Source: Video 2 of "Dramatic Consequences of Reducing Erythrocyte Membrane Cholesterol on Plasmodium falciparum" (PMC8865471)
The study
The authors lower the cholesterol of the erythrocyte membrane with methyl-β-cyclodextrin (MβCD) and examine what this does to blood-stage Plasmodium falciparum, using live fluorescence microscopy, electron microscopy and drug treatments.

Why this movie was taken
To test whether actin polymerization plays a part in the response of infected erythrocytes to MβCD. Trophozoites of the NF54 RhopH2/EXP2 line, in human erythrocytes attached to poly-L-lysine-coated dishes, were given 0.5 µM cytochalasin D (Cyt-D, an actin polymerization inhibitor) for 45 min, then 5 mM MβCD for 30 min, washed, and filmed live. Blue: WGA-Alexa 350, erythrocyte membrane. Red: EXP2-mRuby, parasitophorous vacuolar membrane. Green: RhopH2-mNeonGreen, a rhoptry protein also found at the erythrocyte membrane. Single merged panel. Stated interval about 31 s for Video 2; many file frames are repeats. No clock or scale bar visible.

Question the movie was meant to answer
After Cyt-D and then MβCD, what happens over time to the parasite, its vacuolar membrane and the host erythrocyte?

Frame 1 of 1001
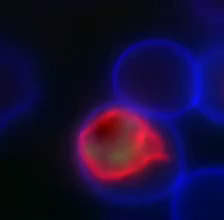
A *Plasmodium falciparum* trophozoite is living inside a human erythrocyte, enclosed in its parasitophorous vacuole and so separated from host cytosol by a second membrane. EXP2 in that membrane is known to form a nutrient pore and the channel of the PTEX protein exporter, so the EXP2 layer marks the parasite's trading border. WGA binds the sialylated glycoproteins of the erythrocyte surface. MβCD has already pulled cholesterol from that membrane, and in other work it also changed the vacuolar membrane in a way that fits cholesterol loss there (PMC4058088), so tension and curvature may be altered in both barriers. Cyt-D was given first to ask whether any response needs new actin polymerization, by parasite or host.

At this point the parasite is still intracellular and its vacuole looks continuous: EXP2 surrounds the rounded body, and the WGA outline encloses both. The parasite sits off-centre, pressed against one side of its host, leaving a crescent of host cytosol opposite. There the vacuolar membrane extends into a pointed loop, probably one of the tubular or sac-like extensions known in untreated trophozoites, though early deformation by MβCD is possible. The dark patch inside the parasite is probably the hemozoin-filled food vacuole. RhopH2 is faint and confined to a few soft patches within the parasite around that region, with no clear rim at the host surface. The uninfected neighbour touching the host has a smooth, rounded outline, while an erythrocyte lying apart from the cluster has an uneven, angular edge, so the cells do not all share one shape.

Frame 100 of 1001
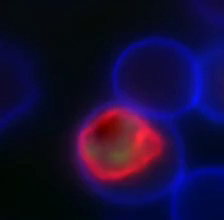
The parasitophorous vacuolar membrane is reshaping its extension into the host cytosol while the rest of the infected cell holds still. The EXP2-lined loop keeps its sharp tip at first, then appears as a blunt, rounded bulge with its lower edge no longer drawn to a point. Because the file repeats frames, this is probably a single step between real exposures, perhaps about half a minute.

The loop is therefore pliable rather than a fixed projection. Its tip probably relaxed under membrane tension, or fluctuated as flexible membranes do, and neither needs new actin filaments. Since Cyt-D preceded filming, this hints that such movement can persist with actin assembly inhibited, but some tip may simply have swung out of the focal plane.

The EXP2 layer remains continuous, the parasite body and its dark food-vacuole region keep their places, and the host's WGA outline stays closed around them. So neither vacuole rupture nor parasite expulsion is visible yet.

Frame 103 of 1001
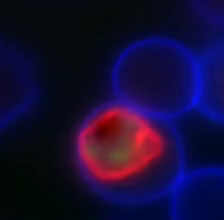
The infected erythrocyte did not visibly change. The parasite, its continuous EXP2-lined vacuolar membrane with the blunt bulge into the host cytosol, and the closed WGA outline all match the previous view. These frames are probably repeats of one exposure, so the match cannot be taken as evidence that the bulge has stabilised or that Cyt-D is holding the membrane still.

The host membrane still encloses both the parasite and the crescent of cytosol, so cholesterol extraction has not visibly opened or collapsed this cell by this point. The neighbouring erythrocyte also keeps its round outline. Its stronger WGA signal along the contact with the next cell is probably two apposed glycoprotein coats seen together, rather than a local response to MβCD.

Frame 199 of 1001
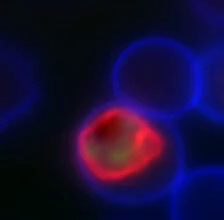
The infected erythrocyte shows no visible change: the parasite remains inside its vacuole and its host, and the blunt EXP2-lined bulge keeps the same shape and the same bright fold at its base. The match is close enough, down to the texture of the EXP2 layer, that this whole stretch is probably one exposure held over repeated file frames. It therefore adds little or no biological time and cannot show that the bulge has settled or that Cyt-D is restraining it.

What still stands is that, at this exposure, the cholesterol-depleted host membrane encloses the parasite, with a crescent of cytosol between the vacuole and the WGA outline on the far side. EXP2 has not visibly spread into that cytosol, which argues against gross vacuole breakdown, although a small or transient pore would not be resolved here.

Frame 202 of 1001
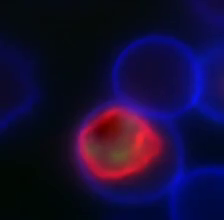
The parasitophorous vacuolar membrane makes another small adjustment in its extension, and the rest of the infected cell holds steady. The EXP2-lined bulge is slightly slimmer, with a shallow notch where its lower side meets the parasite body, and the bright fold at its base looks narrower. The change comes in one step, as it did near frame 100, so each exposure is probably held for about 100 file frames and this step represents roughly half a minute.

A second, modest shape change without lasting growth or retraction fits passive flexing of a soft membrane better than directed movement, and would not need new actin filaments. A slight focus or position shift could explain part of it, since the neighbouring erythrocyte's outline also moves a little.

EXP2 remains continuous, the food-vacuole region keeps its place, and the WGA outline stays closed around the parasite and its cytosolic crescent. After about two intervals, neither vacuole breakdown nor expulsion is visible.

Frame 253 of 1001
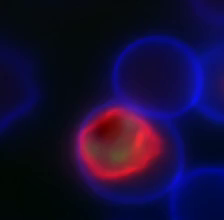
The parasite remains intact within its vacuole, and the vacuolar membrane has made only a slight adjustment. The fold at the base of the bulge is a little more compact and the notch on its lower side shallower, while the bulge reaches about as far into the host cytosol as before. The hemozoin-filled region also looks somewhat rounder, perhaps because the pigment moved inside the food vacuole, but a small focus or stage shift could account for much of this, as the uninfected neighbour's outline shifts too.

The extension is thus neither growing nor retracting steadily, which still fits passive flexing. EXP2 stays continuous and the WGA outline closed, so cholesterol loss has not yet visibly broken either barrier. Without a sample lacking Cyt-D, this stability cannot be credited to blocked actin assembly.

This step comes after about 50 file frames or fewer, so my earlier estimate of about 100 repeats per exposure was not reliable, nor was the elapsed time based on it.

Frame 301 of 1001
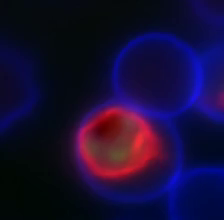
The vacuolar membrane is drawing back the main part of its bulge, leaving only a faint, small EXP2-positive point at its lower side that still reaches into the host cytosol. The broad EXP2-lined sac is narrower, and the fold at its base leans further over. Membrane may be flowing from the sac back into the layer around the parasite, or the sac may be tilting out of focus and leaving its thin tip in view. The faint point could be a fine tubule, which is common in trophozoites, or the blurred edge of the sac. A single step cannot separate active retraction from passive flexing, and neighbouring outlines also shift slightly.

EXP2 still encloses the parasite and the WGA outline remains closed, so no rupture or expulsion is visible.

An EXP2 signal has strengthened in the erythrocyte beyond the round neighbour, so that cell probably carries a second parasite that has moved or come into focus.

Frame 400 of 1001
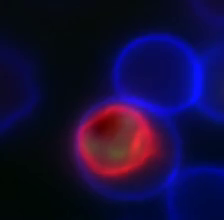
The uninfected erythrocyte touching the infected cell changes most. In a single step its WGA outline brightens, its rounded contour flattens against both neighbours, and the faint haze inside it gives way to a stronger WGA-channel glow. This cell has probably lysed: losing hemoglobin, which absorbs in the WGA-Alexa 350 emission range, would unmask the dye, and a ghost that has lost its swelling pressure would sag against its neighbours. Cholesterol extraction is known to make erythrocytes fragile. Tilting or refocusing is an alternative, but the infected cell's free edge does not brighten in the same way.

The parasite remains enclosed by continuous EXP2 and its host by a closed WGA outline. The vacuolar bulge still reaches into the cytosol but is more rounded, and its faint point has softened, so the point was probably transient or at the edge of focus.

In the erythrocyte beyond, the EXP2 signal has nearly gone, so that parasite probably moved or left focus; expulsion cannot be judged.

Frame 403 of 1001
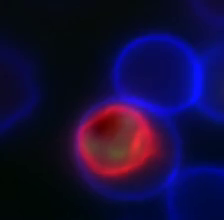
The infected erythrocyte and its neighbours did not visibly change. The parasite still lies inside a continuous EXP2 layer, with the same rounded bulge and bright fold, and the host's WGA outline stays closed around it. This is probably the same exposure repeated, so it adds little or no biological time and cannot show that the vacuole has settled or that Cyt-D is restraining it.

It also gives no independent test of whether the uninfected neighbour lysed. That cell's WGA rim remains about a quarter brighter and its interior about half brighter than before, while the infected cell and the other erythrocytes keep their earlier levels. A focus change across the whole field would not single out one cell, so hemoglobin loss remains the likelier reading, with tilt of that one cell as the alternative. A glow that persists in later, distinct exposures would strengthen it, whereas a return to the earlier haze would favour an optical cause.

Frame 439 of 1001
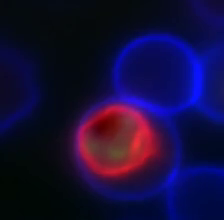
The infected erythrocyte did not visibly change. The parasite remains inside a continuous EXP2-lined vacuole, the bulge keeps its rounded outline and bright basal fold, and the closed WGA outline still surrounds the crescent of host cytosol. Even the fine texture of the EXP2 layer and the faint RhopH2 patch inside the parasite are the same, so this is almost certainly the same exposure held over repeated file frames. It cannot show that the vacuole has stabilised or that Cyt-D is restraining it.

The uninfected neighbour also keeps its brighter WGA outline and inner glow. Because no new exposure has been sampled, that persistence does not yet favour lysis over a change in focus or tilt. The soft EXP2 haze just beyond the bulge fades before it reaches the host membrane, so it is probably out-of-focus vacuolar membrane rather than EXP2 spreading through the host cytosol.

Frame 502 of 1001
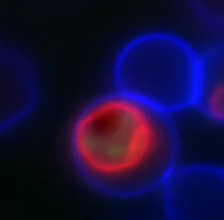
The parasitophorous vacuolar membrane has drawn its bulge in almost flush with the parasite body. In one step the EXP2 layer becomes nearly round, the notch and soft tip on its lower side disappear, and the fold at its base lengthens into a band along the parasite's flank. The sac has probably flattened against the parasite, with its membrane kept in the fold rather than lost. Passive relaxation would suffice, without new actin filaments, although rotation or refocusing could contribute because several outlines shift.

EXP2 remains continuous and the host's WGA outline closed around a cytosolic crescent, so neither rupture nor expulsion is visible. The uninfected neighbour keeps its inner WGA glow in this distinct exposure, which modestly favours hemoglobin loss over a momentary focus change, though lysis remains unproven.

An EXP2-lined rim returns in the erythrocyte beyond, so the fading near frame 400 was probably movement or defocus of that second parasite rather than its loss.

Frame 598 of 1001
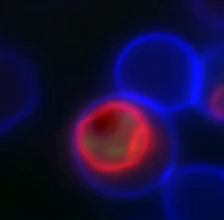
The infected erythrocyte did not visibly change. The parasite stays inside its nearly round, continuous EXP2 layer, with the bright fold along its flank, and the WGA outline still encloses the crescent of host cytosol. The hemozoin region and faint RhopH2 patch also match in detail, so this is almost certainly one exposure repeated. It cannot show whether the bulge has been permanently absorbed or will extend again, nor whether Cyt-D is restraining the vacuole.

The uninfected neighbour's WGA glow and the second parasite's EXP2 rim are likewise unchanged, which adds no new evidence on lysis or on that parasite's fate.

Exposures so far have been held for either about 100 or about 50 file frames, so frame number is a poor clock. Counting distinct exposures is safer: six steps have passed, and if each is one 31 s interval, the host and vacuolar barriers have stayed visibly closed for about three minutes of filming.

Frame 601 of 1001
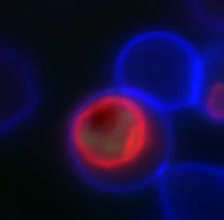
The infected erythrocyte slides within its cluster, toward the uninfected neighbour, while its parasitophorous vacuole becomes a little rounder. The last shoulder of the bulge is drawn in, so EXP2 now follows an almost smooth contour, with the shorter, more compact fold still against the parasite's flank. This continues the flattening seen near frame 502, and passive tension in the vacuolar membrane would be enough to drive it, though slight rotation or refocusing is also possible.

The host moves by about 6% of its own diameter in this step. The neighbour moves less in the same general direction, the erythrocyte on the far side hardly moves, and a cell lying apart from the cluster does not follow, so stage drift does not explain the shift. The host has been creeping this way for several exposures, and is probably pressing on its neighbour as the cells settle on loose attachments. Parasite and host travel together, so this is not expulsion: the WGA outline remains closed, with the cytosolic crescent about as wide as before.

The uninfected neighbour's inner WGA glow persists in another distinct exposure, which adds modest support for hemoglobin loss. The second parasite's EXP2-lined edge comes further into view.

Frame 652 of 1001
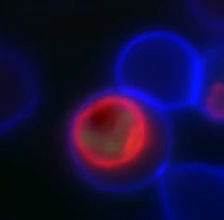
The infected erythrocyte did not visibly change. The parasite still sits inside a smooth, continuous EXP2 layer with the compact fold along its flank, and the host's WGA outline still surrounds it and the cytosolic crescent. The hemozoin region and the faint RhopH2 patch match in detail, so this is almost certainly the exposure from frame 601 held over. It cannot show whether the rounded vacuole is a resting shape or will bulge again, nor whether Cyt-D is restraining it.

If each of the seven steps so far is one 31 s interval, both barriers have stayed visibly closed for about three and a half minutes of filming, on top of the earlier MβCD treatment. That short window does not exclude later rupture or expulsion. The uninfected neighbour's inner WGA glow and the second parasite's EXP2 signal are also unchanged, adding no evidence about lysis or that parasite's fate.

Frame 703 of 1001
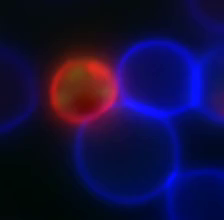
The host erythrocyte has expelled its trophozoite, still wrapped in its vacuolar membrane. After a held exposure, the parasite appears in a single step just outside its host, wedged against the uninfected neighbour. EXP2 still rings it, but its free side carries no WGA rim, so host membrane no longer encloses it there. The hemozoin region had faced the side through which the parasite left and now lies toward the former host, while the EXP2 fold has swung by a different angle, so the parasite probably tumbled in depth. Its EXP2 profile is also about 8% narrower, through rounding in depth or a changed focal plane. This is not normal egress, in which a schizont ruptures and releases merozoites.

The emptied host keeps its diameter and springs back by about a tenth of it, undoing the slide of the preceding exposures. A cell lying apart does not recoil, so strain held in the cluster was probably released. The host's WGA rim is distinct except beneath the parasite, where it almost fades out, so the opening was probably local and may still lie there. EXP2 haze has gone from the far side of the host, with no vacuolar membrane visibly left behind, and the WGA glow inside is about 40% stronger there, which could mean some hemoglobin loss or a shift in focus.

Cholesterol loss probably weakened the membrane, and stored tension or pressure could push the parasite out within one sampling interval. If Cyt-D worked, expulsion does not need Cyt-D-sensitive actin assembly. The rounding near frames 502–601 may have been a prelude, though that link is unproven.

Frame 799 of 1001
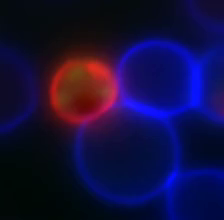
The expelled trophozoite and its former host did not visibly change. The parasite still lies against the emptied erythrocyte and the uninfected neighbour inside a continuous EXP2 layer, with the fold, hemozoin region and RhopH2 patch exactly where they were. This is almost certainly the same exposure held over, so it cannot show whether the vacuole survives outside the host or the parasite stays alive there.

The host's interior is darker in the WGA channel than the neighbour's, but so is its rim: in both cells the interior glows at about half the rim's level. The darkness therefore does not show that the host kept its hemoglobin. Its interior is in fact brighter than the cytosolic crescent was before the exit, which would fit partial hemoglobin loss through the opening, although a change in focus could do the same. The faint EXP2 haze inside the host and neighbour, next to the parasite, is probably its out-of-focus light, not vacuolar membrane left behind, since it fades to nothing toward the host's far side.

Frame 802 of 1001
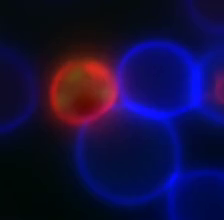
The expelled trophozoite has come to rest beside its former host, still wrapped in vacuolar membrane. This is a distinct exposure, the first since the expulsion appeared, and EXP2 still forms a continuous ring with the fold and hemozoin region in nearly the same orientation. The rolling therefore belonged to the exit and has not continued. The vacuolar membrane has stayed visibly intact outside the host for probably about half a minute, but that does not show that the parasite is viable.

The emptied erythrocyte stays round and within a few percent of its earlier diameter. It has not collapsed or fragmented since the exit, so any opening is small, resealed or covered. Its WGA rim still fades where the parasite sits, so resealing cannot be claimed.

The second parasite's EXP2 signal has strengthened and shifted along its host, near the contact with the uninfected neighbour. That parasite probably moved or turned into focus, and nothing here shows it leaving.

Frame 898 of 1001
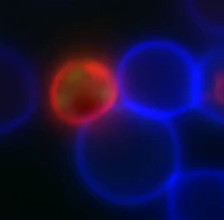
The expelled trophozoite and its former host did not visibly change. The EXP2 ring, its fold, the hemozoin region and the faint RhopH2 patches all match the previous view in detail, so this is almost certainly the same exposure held over. It adds no evidence about how long the vacuolar membrane lasts outside the host or whether the parasite is alive.

The contact between parasite and host does bear on how the exit site looks now. The parasite is flattened there, and its EXP2 edge overlaps some WGA glow. Around its free edge the host has a distinct WGA rim, but beneath the parasite, clear of the neighbour's bright edge, that rim drops to little above the glow of the host's interior. The rim stayed distinct beside the hemozoin and EXP2 while the parasite was inside, so absorption or overlap alone does not explain its loss. The opening may therefore still be there with the parasite sitting in it as a plug, or host membrane may run obliquely beneath the parasite and be too blurred to resolve.

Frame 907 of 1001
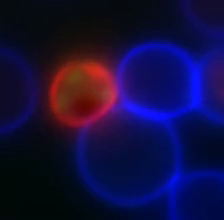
The expelled trophozoite stays docked against its former host and the uninfected neighbour, held in one place and no longer rolling. This is a new exposure, and the cells have shifted together by a similar small amount, so stage drift or refocusing accounts for most of the movement. EXP2 still forms a continuous ring, with the fold and hemozoin region in the same orientation. The vacuolar membrane has therefore stayed visibly intact outside the host for probably about a minute, although this says nothing about the parasite's viability.

The former host also keeps its round outline, without progressive collapse, so any opening is small, resealed or plugged. The flattened edge persists, with the host's WGA rim still hardly resolved beneath the parasite, so the parasite probably adheres to the host there, perhaps by a remaining membrane link or by sitting in the exit site.

The second parasite's EXP2 signal has dimmed and spread in one step, as it did before, so movement or defocus is likelier than expulsion.

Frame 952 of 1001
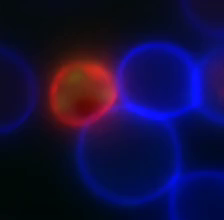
The expelled trophozoite is fitting more closely against its former host. The EXP2-lined edge there becomes straighter and meets the side facing the uninfected neighbour at a sharper corner, pointing into the gap between the two erythrocytes. The vacuolar membrane is therefore still deformable outside the host, and adhesion or a remaining membrane link probably holds it there. The change is small and other cells' outlines shift slightly, so refocusing could account for part of it.

EXP2 remains continuous and the hemozoin region keeps its place, with no sign that the parasite is dispersing or re-entering. The host stays round, again without progressive collapse, though any gap beneath the parasite would be hidden.

This distinct exposure follows the last by fewer than about 50 file frames, so holds are uneven and my elapsed times, including "about a minute" outside the host, are only rough.

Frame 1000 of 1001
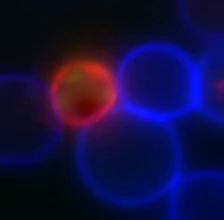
A loosely attached erythrocyte has drifted against the expelled trophozoite's free side, while the parasite stays docked on its former host. After a held exposure, the cell that had lain just clear of the parasite moves by roughly two-fifths of its own diameter in one step, and its faint WGA rim now overlaps the parasite's EXP2 layer. This is probably passive movement on a weak attachment, since erythrocytes do not crawl and the other cells barely shift. The new WGA there therefore belongs to the visitor and is not host membrane re-enclosing the parasite. Nor does the contact suggest invasion, which is a merozoite function.

The parasite hardly moves, so its hold on the former host is firmer than chance contact, through adhesion or an unresolved link. EXP2 remains continuous and the host round, so exit has led to neither visible vacuole breakdown nor host collapse by the movie's end. If the Cyt-D pretreatment was effective, expulsion did not require Cyt-D-sensitive actin polymerization.

The second parasite's EXP2 signal is now a compact spot and its host's WGA glow is stronger; movement, refocusing or hemoglobin loss could explain this.

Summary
A *P. falciparum* trophozoite lives behind two barriers: the vacuolar membrane (EXP2) and the host erythrocyte membrane (WGA). MβCD removes host cholesterol, which probably weakens the outer barrier; the same dose makes erythrocytes lyse more easily under osmotic stress (PMC6933518). The file holds only 13 distinct exposures, for about 50 or 100 frames each. I assume 31 s per exposure; if 50 file frames are one interval, times are longer.

Over about the first three and a half minutes (frames 1–652), the parasite stayed inside. The vacuolar extension changed from a pointed loop to a blunt bulge, then flattened against the parasite, while the host slid toward its uninfected neighbour. Between frames 652 and 703 the parasite left, in one sampled step. It turned over and emerged ringed by EXP2, with no WGA outline on its free side. The host recoiled by about a tenth of its diameter.

For the remaining two minutes or so (frames 703–1000), it stayed docked beside its former host, which kept its round outline. The host's WGA rim is barely resolved beneath the parasite, so the opening may be plugged rather than resealed. Another erythrocyte drifted against the parasite by frame 1000.

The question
The movie answers what happens clearly, but actin's role only partly. The trophozoite is enclosed by its host through frame 652 and outside it at frame 703. Its vacuolar membrane remains visibly continuous and its host does not collapse through frames 802, 907, 952 and 1000. The exit itself falls between exposures, so its mechanism is not seen.

This is the Cyt-D movie: the companions show MβCD alone and ring stages. If the drug worked, expulsion does not require Cyt-D-sensitive actin polymerization. The MβCD-only companion shows the same kind of sudden exit beside a host that persists, and catches the parasite pinched at a narrow opening. One cell of each, without a check on actin, cannot show whether Cyt-D changes expulsion's rate or frequency. Nor does it show parasite viability or prove MβCD was the cause.

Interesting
1. The vacuole rounded up and the host slid against its neighbour before expulsion (frames 301–601), then the host sprang back (frame 703). Strain in the cell cluster may help push the parasite out, or the movements may be incidental. The recoil is secure, since a cell lying apart did not follow; its role is not. Fast three-dimensional imaging of isolated and clustered cells, with and without MβCD, would test it.

2. The emptied host kept nearly the same outline diameter (frames 502 and 799), despite losing a large parasite, and no EXP2 was visible inside it. In the MβCD-only companion, EXP2 spots stayed behind in the host. The host here may have taken in fluid, or flattened on the dish. The similar outline is fairly secure; the volume interpretation is not. Confocal volume measurements with an impermeant dye in the medium would separate these and reveal whether the opening resealed.

3. The uninfected neighbour's interior WGA glow rose by about half at frame 400 and stayed high, with no such change in other cells. The former host's far side brightened by about 40% at the exit, and interior-to-rim ratios then matched in the two cells. Both may have lost hemoglobin. Confidence is moderate for the neighbour and low for the host, where focus may have changed. Absorption imaging near 415 nm would measure hemoglobin directly.

